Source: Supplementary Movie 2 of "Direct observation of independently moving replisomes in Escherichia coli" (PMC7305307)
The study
The authors change the shape of living E. coli cells and control when replication starts, to follow where the replication machinery (replisomes) and the DNA go while a chromosome is copied and segregated.

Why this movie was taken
It is a time-lapse of elongated cells, one overlay panel. Grey is the transmitted-light (phase-contrast-like) image of the cells; red is most likely DnaN-mCherry, the β-clamp, which marks replisomes (inferred; no channel label). The strain is probably AJ2818 (K12 AB1157 background, dnaN-mCherry, hupA-mYPet, dnaC2(ts)); its DNA label, HU-mYPet, does not appear to be shown. In the paper's protocol, cells on an agarose pad are held at 40 °C for about 2 h, where new replication rounds cannot start and cells grow longer, then at room temperature for 10 min to allow initiation, then imaged at 40 °C. No A22 (cell-widening drug) is used in that protocol. 14 frames; frame interval not given. Scale bar 5 µm.

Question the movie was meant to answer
How many red foci does each cell have, where in the cell are they, and do their number, brightness or position change over time?

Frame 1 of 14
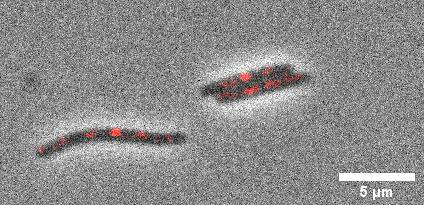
These E. coli cells are being filmed as they copy their chromosome. DnaA opens the single origin and the helicase DnaB is loaded with help from DnaC; two replisomes then travel in opposite directions around the circle. Each fork uses β-clamps (DnaN) to tether its polymerase, and clamps left on the lagging strand accumulate behind it, so DnaN-mCherry, the likely label here, forms a focus where DNA is being copied and is otherwise dispersed in the cytoplasm. With dnaC2(ts), heat blocks helicase loading while growth continues; the brief cool period should then permit a roughly synchronous round. The experiment asks where replisomes sit, and whether sister forks separate, in a cell much longer than its chromosome needs.

The cells are already elongated: one slightly curved filament is about 10 µm long, and two cells lying side by side are each about 6 µm. The filament and the upper neighbour each hold one dominant DnaN focus near mid-cell; the lower neighbour has one somewhat off centre, with a weaker patch beside it. That fits replication having just started on a centrally placed chromosome, with both forks probably too close to resolve. The fainter patches along the cells are probably unbound clamp and noise, though weak replisomes cannot be excluded.

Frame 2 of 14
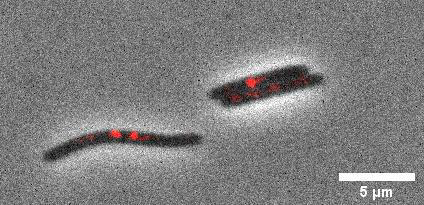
The filament's replication machinery now appears as two sites: where it had one DnaN focus, two of similar brightness sit about 1.2 µm apart, on either side of mid-cell. The simplest reading is that the two sister replisomes, previously unresolved, have moved apart as each copies its own arm of the chromosome. A second chromosome starting replication nearby could look the same, since neither origins nor DNA are shown. Even so, both foci stay within the central part of a cell over 10 µm long, leaving long stretches toward the poles without replisomes.

The upper neighbour keeps one strong focus near mid-cell, with a faint extension beside it, so its forks are probably still together. The lower neighbour has lost its distinct focus and holds only weak patches; its replisome may have disassembled or left the focal plane, or the earlier spot was not a stable one. All three cells have lengthened by roughly 5–10%, so growth continues during replication.

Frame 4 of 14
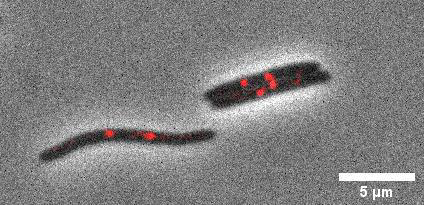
Sister replisomes are now separating in all three cells, which supports the earlier reading that each single focus held two unresolved forks. In the filament the two DnaN foci moved only slightly apart at first, then jumped to about 2.7 µm, roughly double their earlier spacing, while the cell lengthened by only about 10%. Growth alone cannot explain that; probably each fork is carried with its own chromosome arm as the replicating nucleoid spreads along the long axis. The two sites straddle mid-cell unevenly, about 1.0 µm out on one side and 1.7 µm on the side facing the neighbours, and both are far from the poles.

The upper neighbour's focus resolved first into two about 1.1 µm apart, which are now about 1.7 µm apart. The lower neighbour first regained one strong focus, then showed two about 1 µm apart, one close to the shared cell border and only probably its own. My suggestion that its replisome had disassembled now looks less likely: it probably loaded clamps later or was out of focus. Two chromosomes per cell, each with paired forks, remain possible without a DNA or origin label here. They are less likely, though, because dnaC-blocked cells in related work held a single chromosome (PMC10020239).

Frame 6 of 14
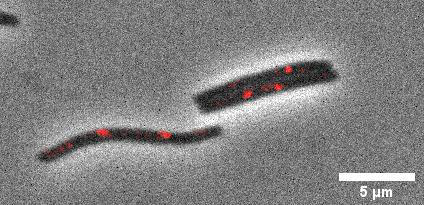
The sister replisomes keep separating far faster than the cells grow. In the filament the DnaN foci move apart from about 2.7 to 3.5 to 4.1 µm while the cell lengthens by only about 6%. What looked like a jump now reads as sustained movement. Both foci head away from mid-cell, the one nearer the pair of neighbours leading. Probably each fork travels with DNA spreading outward, which would leave the unreplicated terminus region stretched between them; two separate chromosomes remain an alternative.

In the lower neighbour the foci separate from about 1 to 2.1 µm. The focus formerly at the shared border now lies clearly inside this cell, so it very likely belongs to it. The upper neighbour keeps one distinct focus, now well off centre, and a faint patch roughly opposite. Its second replisome may be out of focus or holding fewer clamps; fork loss cannot be excluded, but completed replication is hard to infer from one dim spot.

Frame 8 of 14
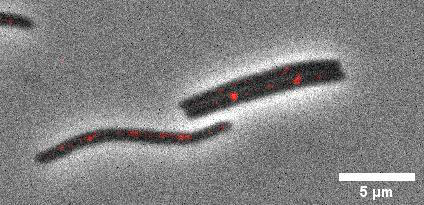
The replication sites keep moving outward, but the filament's now hold less clamp. Its two main DnaN foci separate from about 4.1 to 5.0 to 6.1 µm while the cell grows by less than 10%. In the lower neighbour they go from about 2.1 to 3.6 to 4.3 µm, also faster than growth. Both pairs now lie near the quarter positions. In ordinary E. coli, foci there can be new replisome pairs on separate sister chromosomes (PMC5293282). Here each pair was followed outward frame by frame, which favours sister forks of one round; so does the companion movie of elongating cells, where isolated cells carry one central nucleoid. Separate chromosomes are not excluded, because two forks on one circle must eventually meet at the terminus.

The filament's foci were still strong one frame ago, then fell to about half that brightness, not far above several patches between them, while the lower neighbour's stayed bright, so bleaching alone is unlikely. The upper neighbour has lost its distinct focus and has had only weak patches since. Clamp unloading as synthesis ends would fit both, but fork stalling or local defocus could too, and no convergence of foci has been seen.

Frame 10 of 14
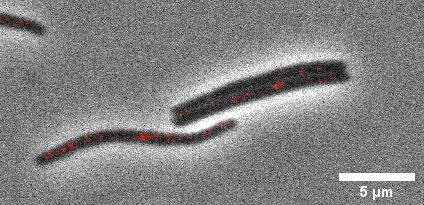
Replication sites are no longer moving outward. In both the filament and the lower neighbour, the DnaN signal has shifted from two widely spaced sites to one dominant focus nearer mid-cell, while the filament lengthened by about 4% and the lower neighbour by about 8%. The filament first showed a compact focus about 1 µm inward of its neighbour-side site, which was still present, then a single, elongated focus almost at mid-cell. The lower neighbour passed through weak patches before one focus appeared about 1 µm off centre, leaving only a faint patch at its former far site. Both new foci are dimmer than the early ones.

This is the first hint of the inward return expected if two forks on one circle finish their arms and meet at the terminus, held between the segregating sister chromosomes; such a return to mid-cell before termination was reported in normally shaped E. coli (PMC2288635). It favours the one-chromosome reading over separate chromosomes at the quarter positions. The movement was not continuously traceable, however: clamps could instead have unloaded at one site and reloaded elsewhere, or a fork could have left focus. The upper neighbour still shows only weak patches, so its replication may be finished, but this remains unproven.

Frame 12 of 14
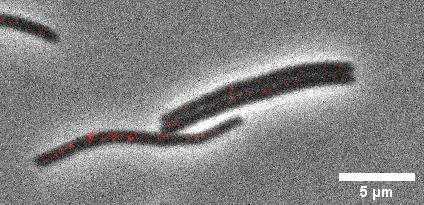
The replication machinery is probably being dismantled: neither the filament nor the lower neighbour still holds a dominant DnaN focus. The filament's near-mid-cell focus broke up into several weak spots whose positions differ from frame to frame, unlike replisomes on a slowly moving chromosome. Its summed clamp signal fell by only about a tenth meanwhile, so clamp has mostly spread out and not bleached away. In the lower neighbour, the off-centre focus faded to a weak patch while another across mid-cell, nearly 3 µm away, briefly brightened, then faded too. The upper neighbour still has only weak patches.

If both forks have reached the terminus, clamps should unload within minutes and disperse, as measured in ordinary cells (PMC4284645), and heat-blocked DnaC would prevent a new round from replacing them. Defocus or stalled forks could also contribute, so completion remains an inference. The lower neighbour's switch also weakens my earlier reading of inward return, since one focus may not be the same replisome over time. The cells keep lengthening, by about 4% in the filament and nearly 10% in the pair, with no clear constriction, so growth continues without visible division.

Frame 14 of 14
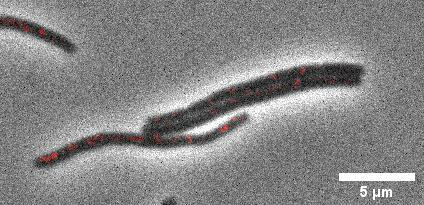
No clear replisome has reformed: clamp stays mostly dispersed, and the only brighter spots are outlying ones in the filament. There, signal built up over two successive frames near both ends, about 1.3 and 1.7 µm from the poles and roughly 12 µm apart, while the middle kept only weak patches. These two spots reach only about half the brightness of the early foci, little more than the brightest patches of the preceding frames, and stand out in a single frame. They may be chance gatherings of free clamp, or aggregated protein, where there is probably little DNA: in the companion movie of elongating cells the nucleoid stays central and leaves long ends empty. Replisomes on outlying sister chromosomes could also do this, but heat-blocked DnaC should prevent fresh initiation.

The upper neighbour has a faint spot near a quarter position in both of these frames, and the lower one shows a similar spot beside it now. Neither is brighter than the weak patches these cells have held for several frames, so they do not count against the view that replication has ended.

The filament lengthened by about 3% and the pair by over 10%. None has visibly divided, though the pair has more than doubled in length since the start. Outward separation remains the clearest result; termination is unproven.

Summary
E. coli copies its circular chromosome with two replisomes leaving one origin. β-clamps (probably DnaN-mCherry here) gather at active forks, while heat-blocked DnaC should prevent new rounds. No interval is given, so times are frame numbers. In frame 1, each cell has one dominant focus at or near mid-cell, consistent with two unresolved forks. Over frames 2–8, the filament's two foci separate from 1.2 to 6.1 µm. The lower neighbour's go from about 1 to 4.3 µm over frames 4–8, also outpacing growth. The upper neighbour shows two foci in frames 3–4, 1.1 then 1.7 µm apart, one in frames 5–6, and has lost distinct foci by frame 8. By frame 10, the filament and lower neighbour each hold one main, dimmer focus nearer mid-cell; by frame 12, only weak patches remain. In frames 13–14, two spots of intermediate brightness gather near the filament's ends, while the pair shows nothing above its usual patches. The filament grows from about 10 to nearly 15 µm and the pair from 6 to about 15 µm, without visible division.

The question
Largely answered for the early part. Each cell mostly has one or two distinct foci: one at or near mid-cell at first (frame 1), then two on either side of it (filament, frames 2–8; lower neighbour, frames 4–8; upper neighbour, frames 3–4). Number, position and brightness all change. The separation is clear and exceeds growth. Dimming is evident by frame 8 in the filament, while the lower neighbour's foci stay bright. Return toward mid-cell (frame 10) is less certain because foci cannot be traced continuously. Loss of distinct foci (frame 12) is clear, but its cause is not. In the filament the summed clamp signal stays nearly level from frame 9 on, so the clamp has dispersed more than bleached, as expected after termination (PMC4284645). The continuous outward tracks favour sister forks on one chromosome; so does the single central nucleoid in isolated cells of the companion elongation movie, though without DNA or origin labels here separate chromosomes are not excluded. Wide separation with later return agrees with PMC2288635; other studies of normally shaped cells find sister replisomes mostly confined together (PMC5293282, PMC11255300).

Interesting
First, the foci separate by similar amounts in frames 4–8, about 3.4 µm in the filament and 3.3 µm in the shorter lower neighbour. Nucleoid spreading, rather than cell length, may set the pace. Confidence is low with two cells; many cells of different lengths, with HU and origin labels, would test it.

Second, the filament elongates about 1.5-fold while the pair elongates about 2.4-fold. The difference is clear; its cause is not. The filament may be heat-stressed, damaged or limited by its DNA content. Measuring single-cell growth against DNA content and an SOS reporter would help.

Third, clamp signal gathers near both filament ends in the last frame. It is only slightly brighter than the patches before it, so it may be a chance fluctuation, or aggregates or free protein in DNA-poor cytoplasm; replisomes on outlying chromosomes are less likely. A longer recording would show whether it persists, and HU-mYPet, an aggregate marker such as IbpA, and a second replisome subunit would separate these readings.

